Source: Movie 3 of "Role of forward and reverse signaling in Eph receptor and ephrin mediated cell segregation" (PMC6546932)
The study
The authors mix human HEK293 cell lines stably overexpressing the receptor EphB2 or its ligand ephrinB1, and ask how signalling through the receptor (forward) and through the ephrin (reverse) affects the behaviour and arrangement of the two populations.

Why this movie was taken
It is the wild-type ephrinB1 case, filmed late in a mixing assay, when cells are crowded. EphB2 cells are green and ephrinB1 cells are red; these are whole-cell labels (the methods give CMFDA green and CMRA red tracker dyes), not reporters of signalling. Single panel, 768 by 720 pixels. The methods give one image every 3 min for live imaging, and the figure legend gives a period of 300 min; the file has about 106 distinct frames. No clock or scale bar is visible in the frames supplied.

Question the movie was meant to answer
How do the green and red cells behave when they meet at high density, and does the arrangement of the two populations change over time?

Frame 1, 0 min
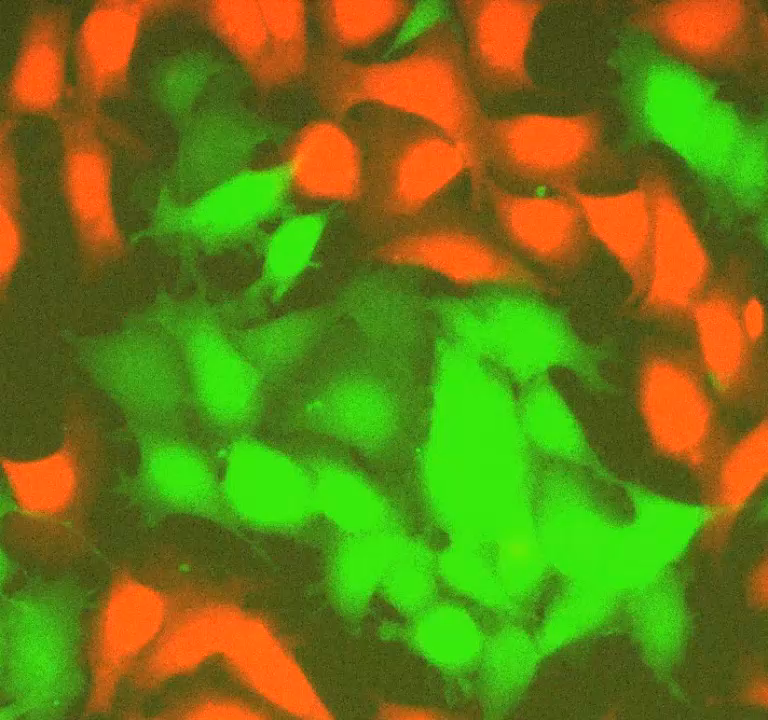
The EphB2 cells are already largely sorted from the ephrinB1 cells: most form one cohesive island, while ephrinB1 cells lie around it in looser chains and groups. The separation is incomplete, since a few EphB2 cells sit apart among ephrinB1 neighbours. Both populations are HEK293 cells, so their main engineered difference is receptor or ligand. When they touch, ephrinB1 clusters EphB2 and triggers forward signalling, which in other cells acts through Rho-family GTPases to collapse protrusions and drive retraction; ephrinB1 can signal in reverse into its own cell. Separation requires the bound complexes to be cleaved or internalised, while like cells can stay adherent.

EphB2 cells at the island's edge carry spikes and thin fibres, which could be exploratory filopodia or retraction fibres left by withdrawal; one frame cannot tell. Dark gaps, either bare substrate or thin, weakly labelled cytoplasm, separate much of the border, but contact persists where an elongated EphB2 cell meets a rounded ephrinB1 cell and at the island's pointed corner. The tracker dyes show identity and shape, so uneven brightness probably reflects dye load and cell thickness rather than signalling. The movie will test whether these contacts end in repulsion and whether the crowded border sharpens, holds or remixes.

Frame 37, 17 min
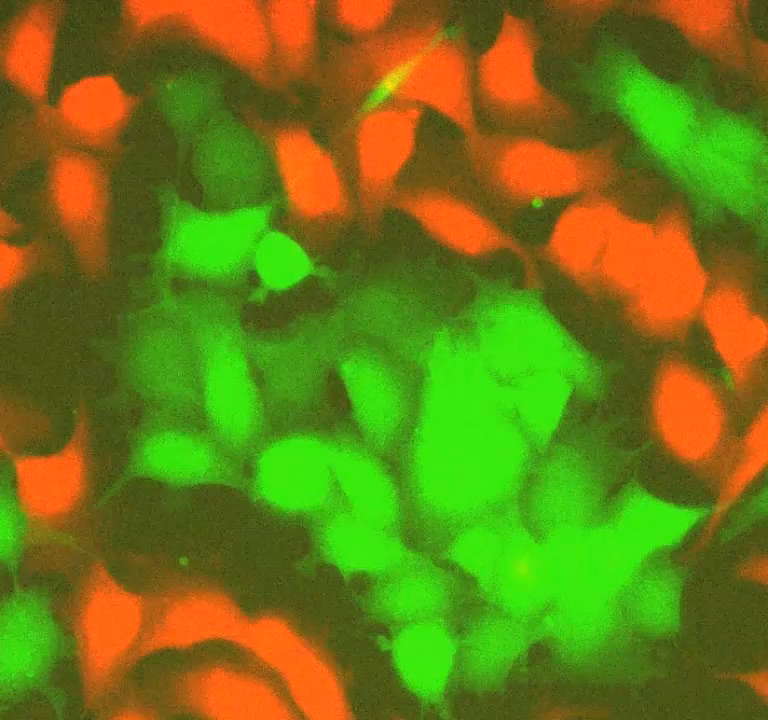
The EphB2 and ephrinB1 cells pull apart at several contacts while each population tightens on itself, so the border becomes cleaner without much net migration. The elongated EphB2 cell tapers to a thin tip against its ephrinB1 neighbour, then loses that contact by 17 min. It shortens and broadens beside a small EphB2 cell, which has rounded up but keeps short spikes. Withdrawal over minutes fits EphB2 forward signalling driving actomyosin contraction, although reverse signalling or ordinary motility could contribute.

Along the island's upper edge, an ephrinB1 cell draws its body away, leaving a narrow tail toward the EphB2 cells, while ephrinB1 cells nearby pack into a tight cluster. EphB2 cells also close a notch within the island, and its lower-left margin smooths, consistent with like-cell adhesion and tension. Repulsion is not universal: the corner contact persists, and an isolated EphB2 cell thins into a spindle overlapping an ephrinB1 cell, perhaps squeezed over or under it.

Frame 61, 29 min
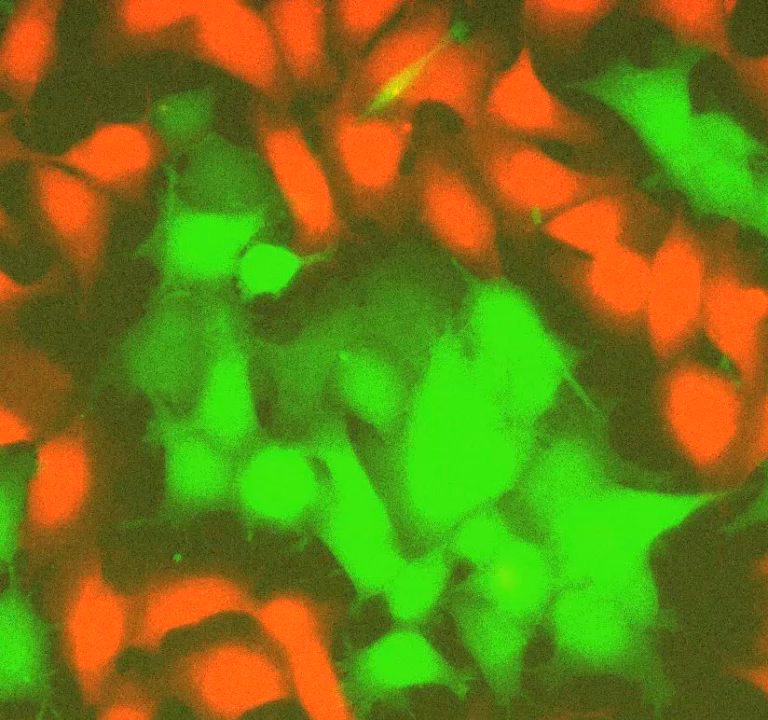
Both populations keep breaking and remaking contacts, so the border is held dynamically rather than sealed. At the island's lower-left margin, an EphB2 cell loses its long tail toward the ephrinB1 side by 21 min and becomes compact against a rounded EphB2 neighbour, probably through actomyosin contraction. Forward signalling could drive this, but ordinary tail retraction looks the same.

Elsewhere the gap is being re-entered. An ephrinB1 cell stretches steadily toward the dim EphB2 cells at the island's upper left and reaches them, or nearly so, by 29 min, with no recoil yet. The lowest EphB2 cell extends fine processes toward an ephrinB1 chain around 23 min, then broadens with fewer of them. The corner contact persists as a sharply drawn tip, suggesting adhesion under tension.

Compaction is also reversible: the tight ephrinB1 cluster loosens into a chain of distinct cells, and gaps open between EphB2 cells low in the island. Like-cell adhesion therefore still allows rearrangement.

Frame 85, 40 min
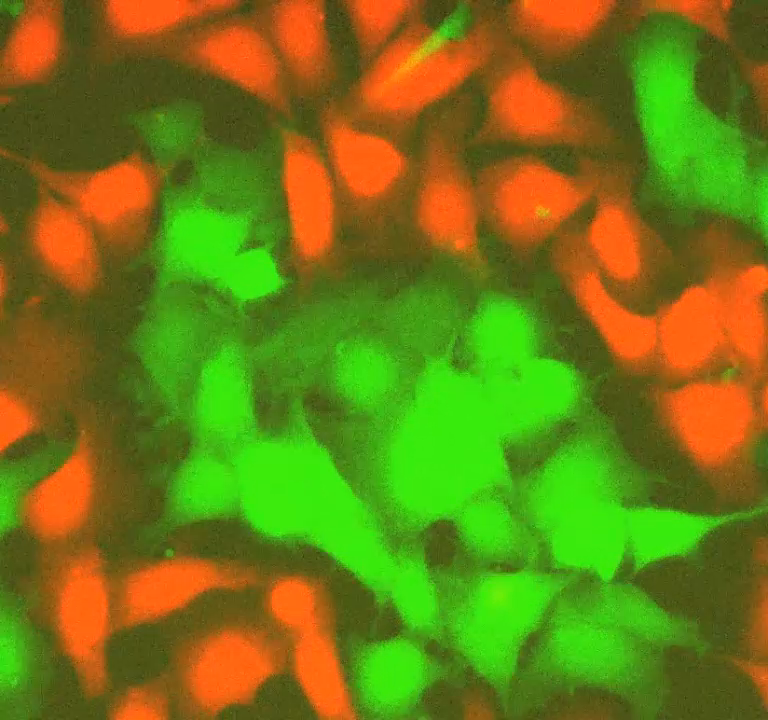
The EphB2 cells now withdraw in a way that fits contact repulsion. A small, bright EphB2 cell at the island's upper left extends a process to the tip of an elongated ephrinB1 cell by 32 min. It loses the process by 34 min, then settles against its EphB2 neighbour. This speed suits forward signalling through actomyosin contraction, though one event cannot rule out ordinary retraction. The separate EphB2 group beyond the ephrinB1 chain also draws in a pointed arm, more gradually.

Within the island, EphB2 adhesions rearrange. A rounded cell at the lower left spreads against its elongated neighbour, smoothing that margin, while the upper-right mass resolves into two rounded lobes, probably overlapping cells separating. The lowest EphB2 cell pulls in its spikes and rounds up, from contraction or perhaps approaching mitosis.

The corner cell does the opposite: its outward tip lengthens as a cleft opens behind it, so the heterotypic border is not uniformly repulsive and like-cell contacts can yield.

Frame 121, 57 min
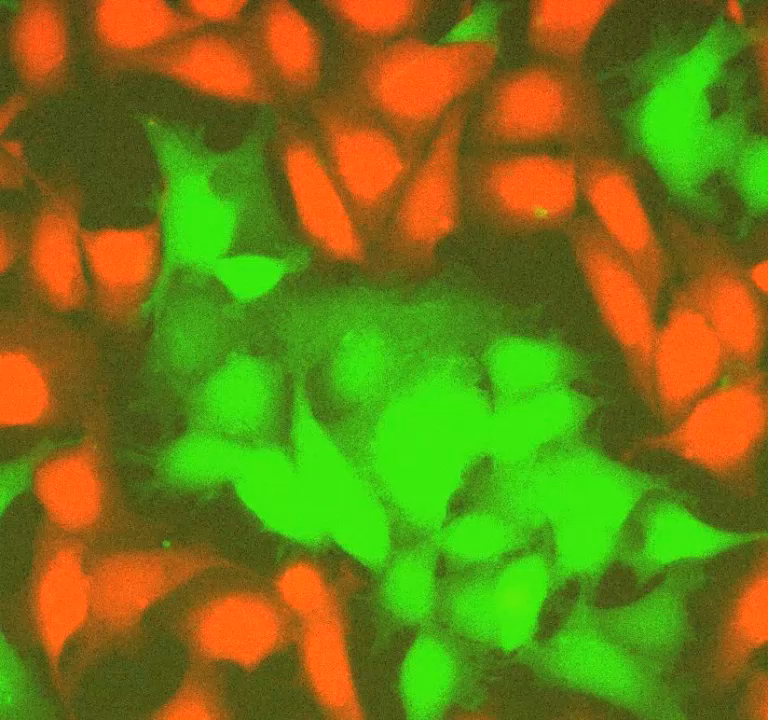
The EphB2 and ephrinB1 cells separate at two more sites, but elsewhere they stay pressed together. The isolated EphB2 spindle draws off the ephrinB1 cell it overlapped, ending as a short wedge at its edge. Above the island, an ephrinB1 cell withdraws its foot from the EphB2 margin, and a gap widens there from about 49 min. Since the ephrin-bearing cell retreats here, reverse signalling or ordinary motility could contribute alongside EphB2-driven repulsion. The separate EphB2 group also contracts abruptly around 51 min, opening internal holes and leaving a spiky fringe, probably retraction fibres.

At the upper left, by contrast, an ephrinB1 cell slides along the EphB2 margin and remains closely apposed without recoil. The small EphB2 cell beside that margin again extends a process toward ephrinB1 territory.

The lowest EphB2 cell respreads by 49 min without dividing, so its earlier rounding was probably transient contraction rather than mitotic entry. Clefts nearby show like-cell contacts still rearranging.

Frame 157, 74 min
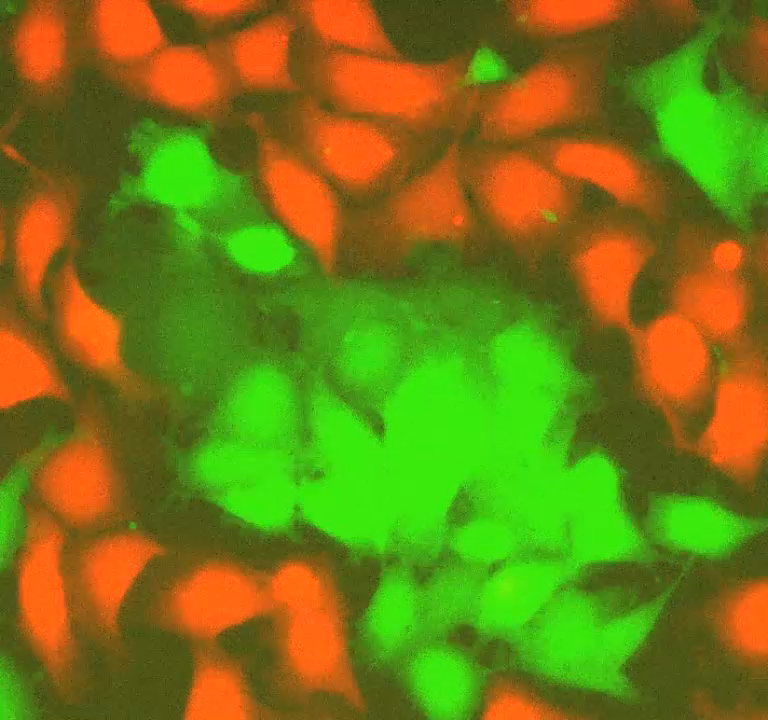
The EphB2 cells at the island's upper left trade places at the border: one retracts while its neighbour spreads. The bright cell's long tail lies along an ephrinB1 cell, thins from 60 min and is gone by 69 min. Its body rounds and shifts outward behind a ruffled or blebbing fringe, fitting actomyosin contraction, perhaps from forward signalling. The dim EphB2 cell then fills the vacated space with a broad, smooth sheet, while the ephrinB1 cell slides back and bends into a crescent around it. No collapse follows, so being next to ephrinB1 does not by itself halt EphB2 spreading.

The small EphB2 cell again probes an ephrinB1 cell's tip, then loses the process by 74 min. This second such retreat strengthens the repulsion reading. The isolated EphB2 wedge also abruptly loses its spike after 71 min.

Within the island, the upper-right lobes merge again, but the corner cell parts from its like neighbours between about 66 and 74 min. It keeps its outward tip, with only fine fibres crossing the gap behind it, so EphB2 cohesion can fail outright. Below it, a spread EphB2 cell contracts, leaving a taut fibre.

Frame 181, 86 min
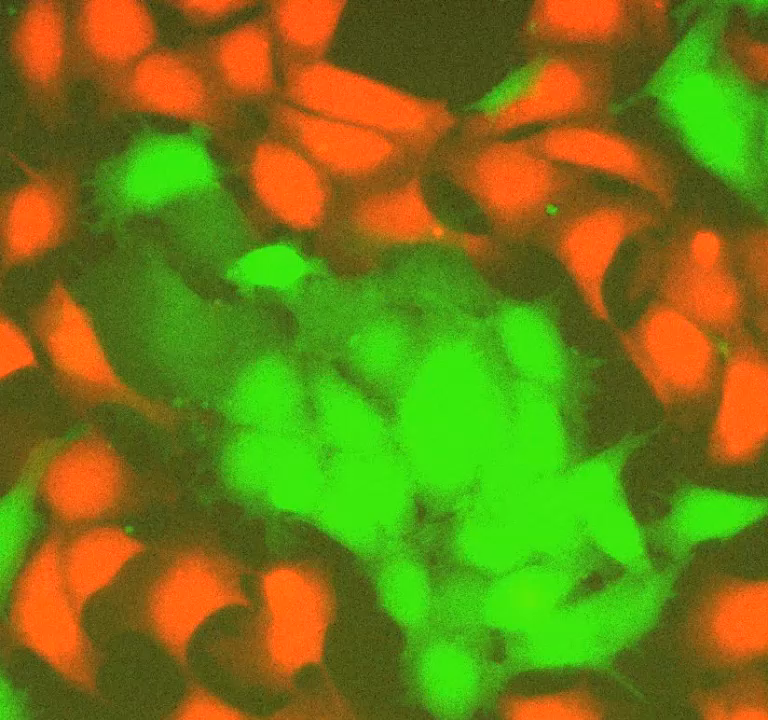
The ephrinB1 cells pull back from several contacts while EphB2 cells keep spreading into the border. The ephrinB1 cell facing the small EphB2 cell at the upper left loses its pointed tail and becomes oval, mostly between 84 and 86 min. A neighbour above the island loses a thin strand in the same interval. Such abrupt shortening fits release of an adhesion under tension; reverse signalling could contribute, but gaps with smooth, concave edges also open between ephrinB1 cells away from the island, pointing to general contractility.

At the island's top, a dim EphB2 cell advances a rounded lobe against ephrinB1 cells, while its flank draws in and a gap opens. The isolated EphB2 wedge re-elongates over its ephrinB1 neighbour, so its earlier separation was reversible.

Within the island, a cleft above the lowest EphB2 cells widens, then narrows by 86 min. The cell that left the taut fibre respreads against its neighbours, restoring like-cell contact.

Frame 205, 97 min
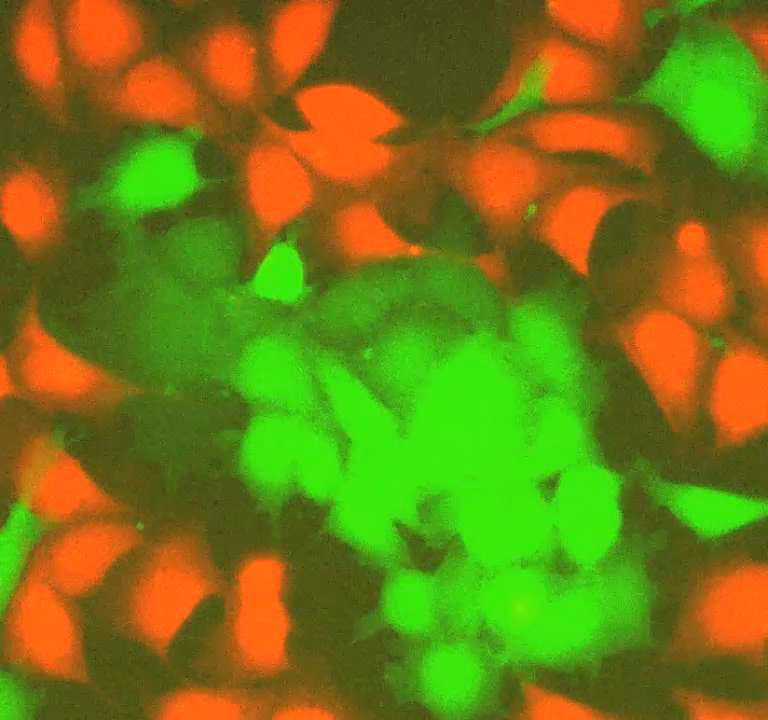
The EphB2 cells at the border now do two opposite things: thick ones contract while dim ones spread thin sheets. The original corner cell lies almost detached and keeps its tapered outward tip, so the island cell behind it has become the new corner. This new corner cell holds two points, one toward the ephrinB1 side and one toward the detached cell, until 94 min, then loses both and rounds up by 97 min; a small EphB2 cell low in the island rounds too. Actomyosin contraction is the likely engine. Neither point clearly touched ephrinB1 just beforehand, and one faced a like cell, so forward signalling is not the obvious trigger; failed adhesion or approaching mitosis are alternatives.

At the left, the crescent ephrinB1 cell's tail thins to a strand by 90 min and largely disappears, while faint EphB2 cytoplasm spreads just beyond it. A similar faint sheet enters a gap among ephrinB1 cells above the island, so some "gaps" are probably thinly occupied. A neighbouring ephrinB1 cell also points toward the island, keeping the border contested.

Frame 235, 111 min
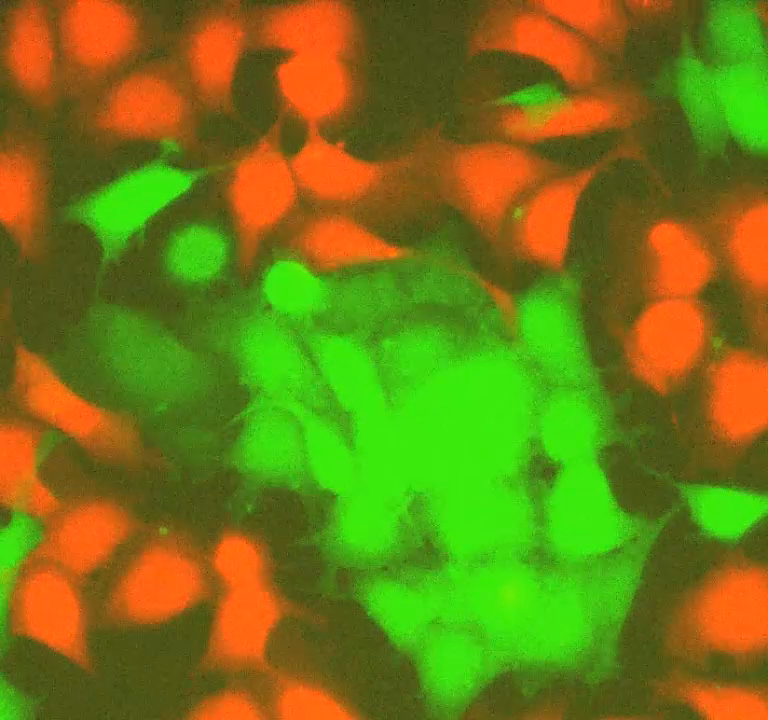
The EphB2 cells at the island's upper left show the clearest shape change. A dim EphB2 cell lying between the broad sheet and the bright cell draws away from its neighbours by about 102 min, becomes oval by 107 min and is a compact, brighter ball by 109 min. Its brightening fits the same dye in a thicker body. Mitotic rounding is plausible, though contraction or detachment could look similar, and division would settle it.

The small EphB2 cell again touches the facing ephrinB1 cell's tail, then loses its process between 109 and 111 min and rounds against the island. This third retreat again favours repulsion. Yet the bright EphB2 cell beside it elongates and sends a thin process to that same ephrinB1 cell, so probing continues.

The rounded corner cell lengthens again by 103 min, arguing against mitotic entry. The dim EphB2 cell below it fans out and reaches the detached EphB2 cell by 111 min, a like-cell contact being sought across open space. The lowest EphB2 cells close their clefts. Two ephrinB1 cells away from the EphB2 border also round, consistent with general contractility.

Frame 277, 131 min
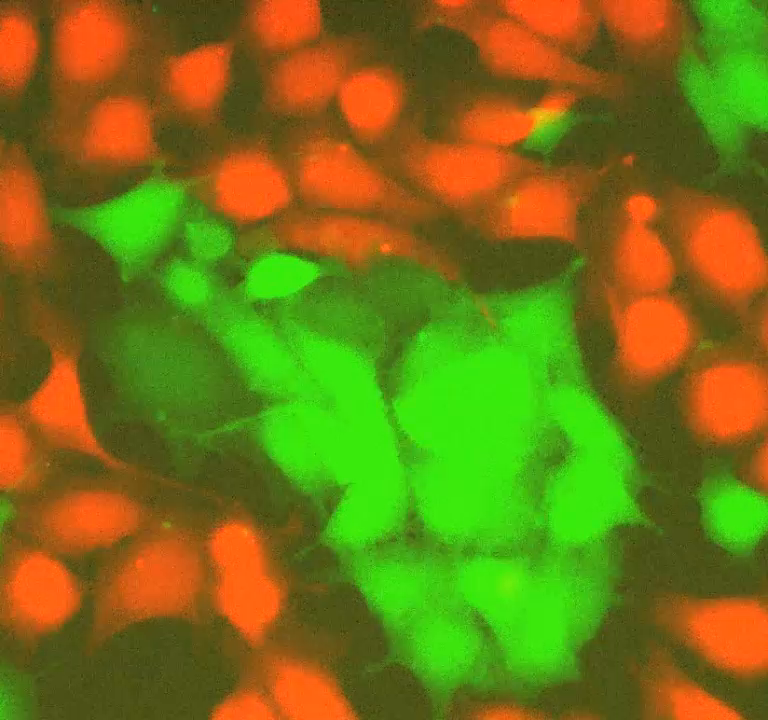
The rounded EphB2 cell at the island's upper left almost certainly divides: it stays a ball through 126 min, pinches into two joined lobes by 129 min, and two smaller bodies of similar brightness lie apart in its place by 131 min. This favours mitotic rounding for its earlier withdrawal, so that retreat should not be counted as repulsion.

At the island's upper right, an EphB2 cell and an ephrinB1 cell hold a pointed contact through 129 min. By 131 min the gap beside it widens as the ephrinB1 cell draws back, while the EphB2 spike remains extended. Tension in the ephrinB1 cell, perhaps with reverse signalling, fits this better than EphB2 collapse. The ephrinB1 cell under the isolated EphB2 wedge also loses its tail by 128 min, leaving a fragment, and the wedge slides across it.

The dim EphB2 cell below the corner withdraws its foot from the detached EphB2 cell by 114 min, and that cell shortens by 123 min, so their brief like-cell contact fails. Within the island, clefts divide cohesive blocks.

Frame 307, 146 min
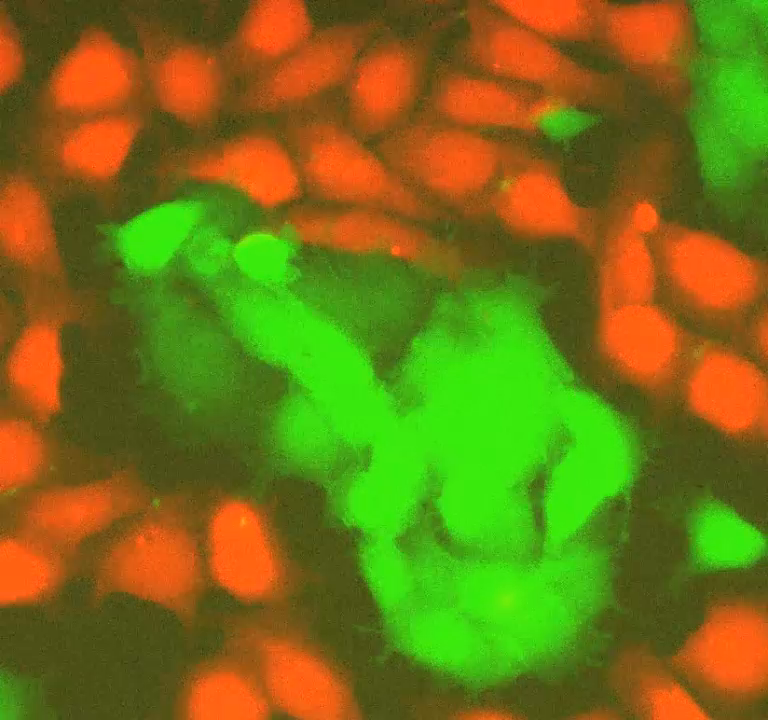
The EphB2 island now contracts around much of its margin, widening the space between the populations. The bright EphB2 cell at the upper left holds its long process toward the left-hand ephrinB1 cell until 139 min, loses it by 141 min, and leaves a scrap near an ephrinB1 neighbour above. It then grows a ruffled or blebbing fringe, as after its earlier retraction. Actomyosin contraction fits, with forward signalling a possible trigger. The small EphB2 cell and the upper-right spike also withdraw by 139 min, while the lower margin rounds off behind fine, probably retraction, fibres. The left-hand ephrinB1 cell shortens too, so clearance is not EphB2-driven alone.

The presumed daughter cells support division: the upper one apparently flattens into a dim sheet from 139 min, reaching an ephrinB1 cell without visible recoil, while its sister stays rounder. Clefts still deepen within the island, so its smoother outline does not mean tighter adhesion throughout.

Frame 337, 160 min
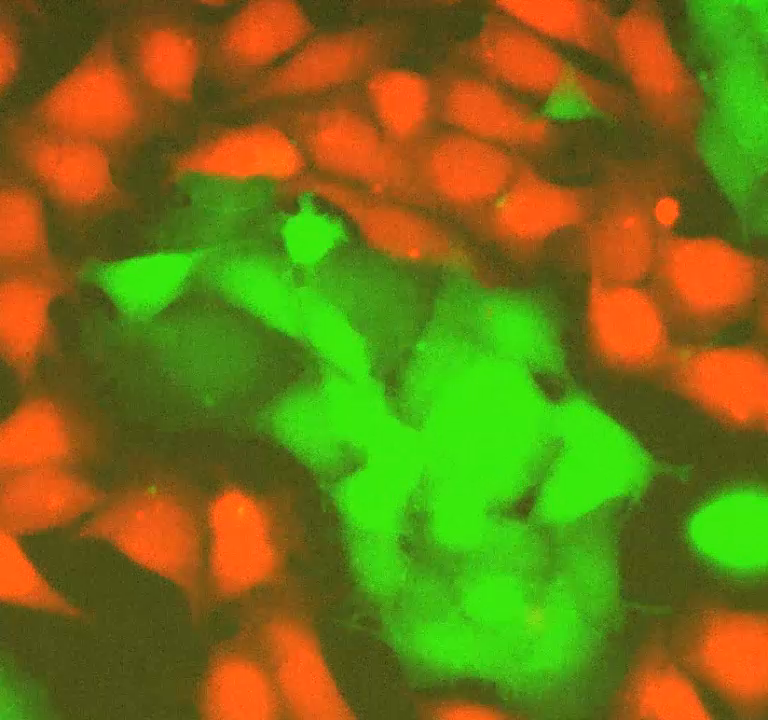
The EphB2 cells reverse much of their recent contraction and spread back into the border. At the upper left, the presumed rounder daughter flattens from about 153 min, as cells usually do after mitosis. Together the dim cells form a sheet with a long, straight edge against an ephrinB1 cell, which flattens along it. They stay apposed without visible recoil, so either contact is too weak to trigger collapse or adhesion and crowding outweigh it.

Farther left, another dim EphB2 sheet widens into the cleared space, and a faint skirt spreads from the island's lower margin, probably through Rac-driven protrusion. The bright EphB2 cell re-elongates as its fringe fades.

The small EphB2 cell behaves differently: it shifts toward the ephrinB1 side and becomes compact and spiky, while the ephrinB1 cell beside it shortens and a gap opens, consistent with mutual withdrawal.

The corner cell extends a fine process into open space near the detached EphB2 cell, probably the one that left this corner earlier. That cell draws into a dumbbell by 154 min and a bright ball by 157 min, from contraction or mitotic entry, while a new hole opens behind the corner cell.

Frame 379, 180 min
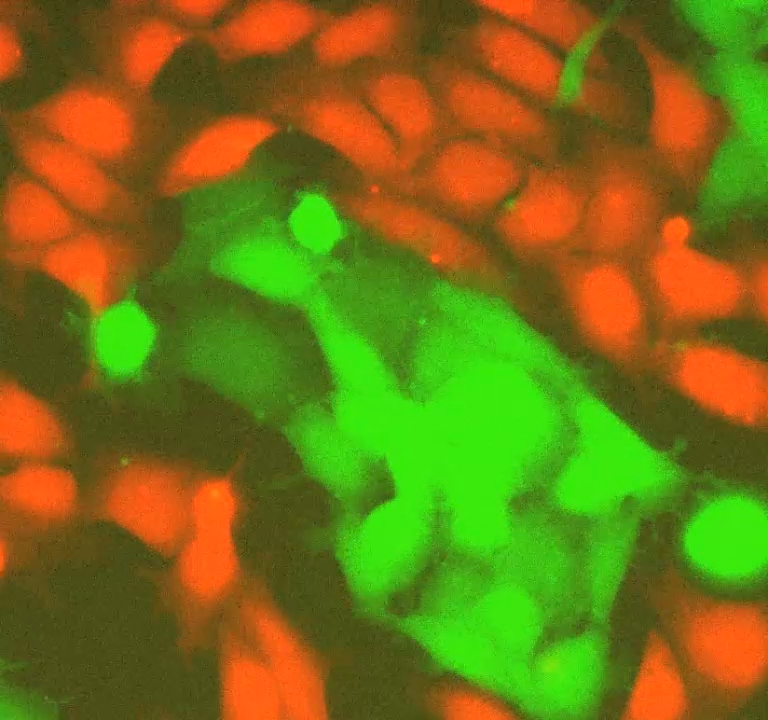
The EphB2 island draws its margins taut while cells at its upper left lose contacts. The bright EphB2 cell there pulls in its pointed ends by 167 min, rounds by 170 min, then moves off the dim sheet toward the ephrinB1 side. By 180 min it is a ball apart from its neighbours, pressed against a newly extended ephrinB1 process. Its rounding precedes that visible touch, so contractility or mitotic entry is at least as likely as repulsion by this contact.

The dim EphB2 sheet beneath withdraws its outer skirt, mainly after 173 min. The long apposition above it also partly fails: the ephrinB1 cell shifts away from about 170 min and a gap opens, so that contact was delayed, not stable.

Along the island's upper right, EphB2 cells close a hole and merge their lobes into a nearly straight edge by 180 min, consistent with like-cell adhesion and shared actomyosin tension. The isolated EphB2 wedge instead narrows into a long strand between ephrinB1 cells, perhaps squeezed by crowding.

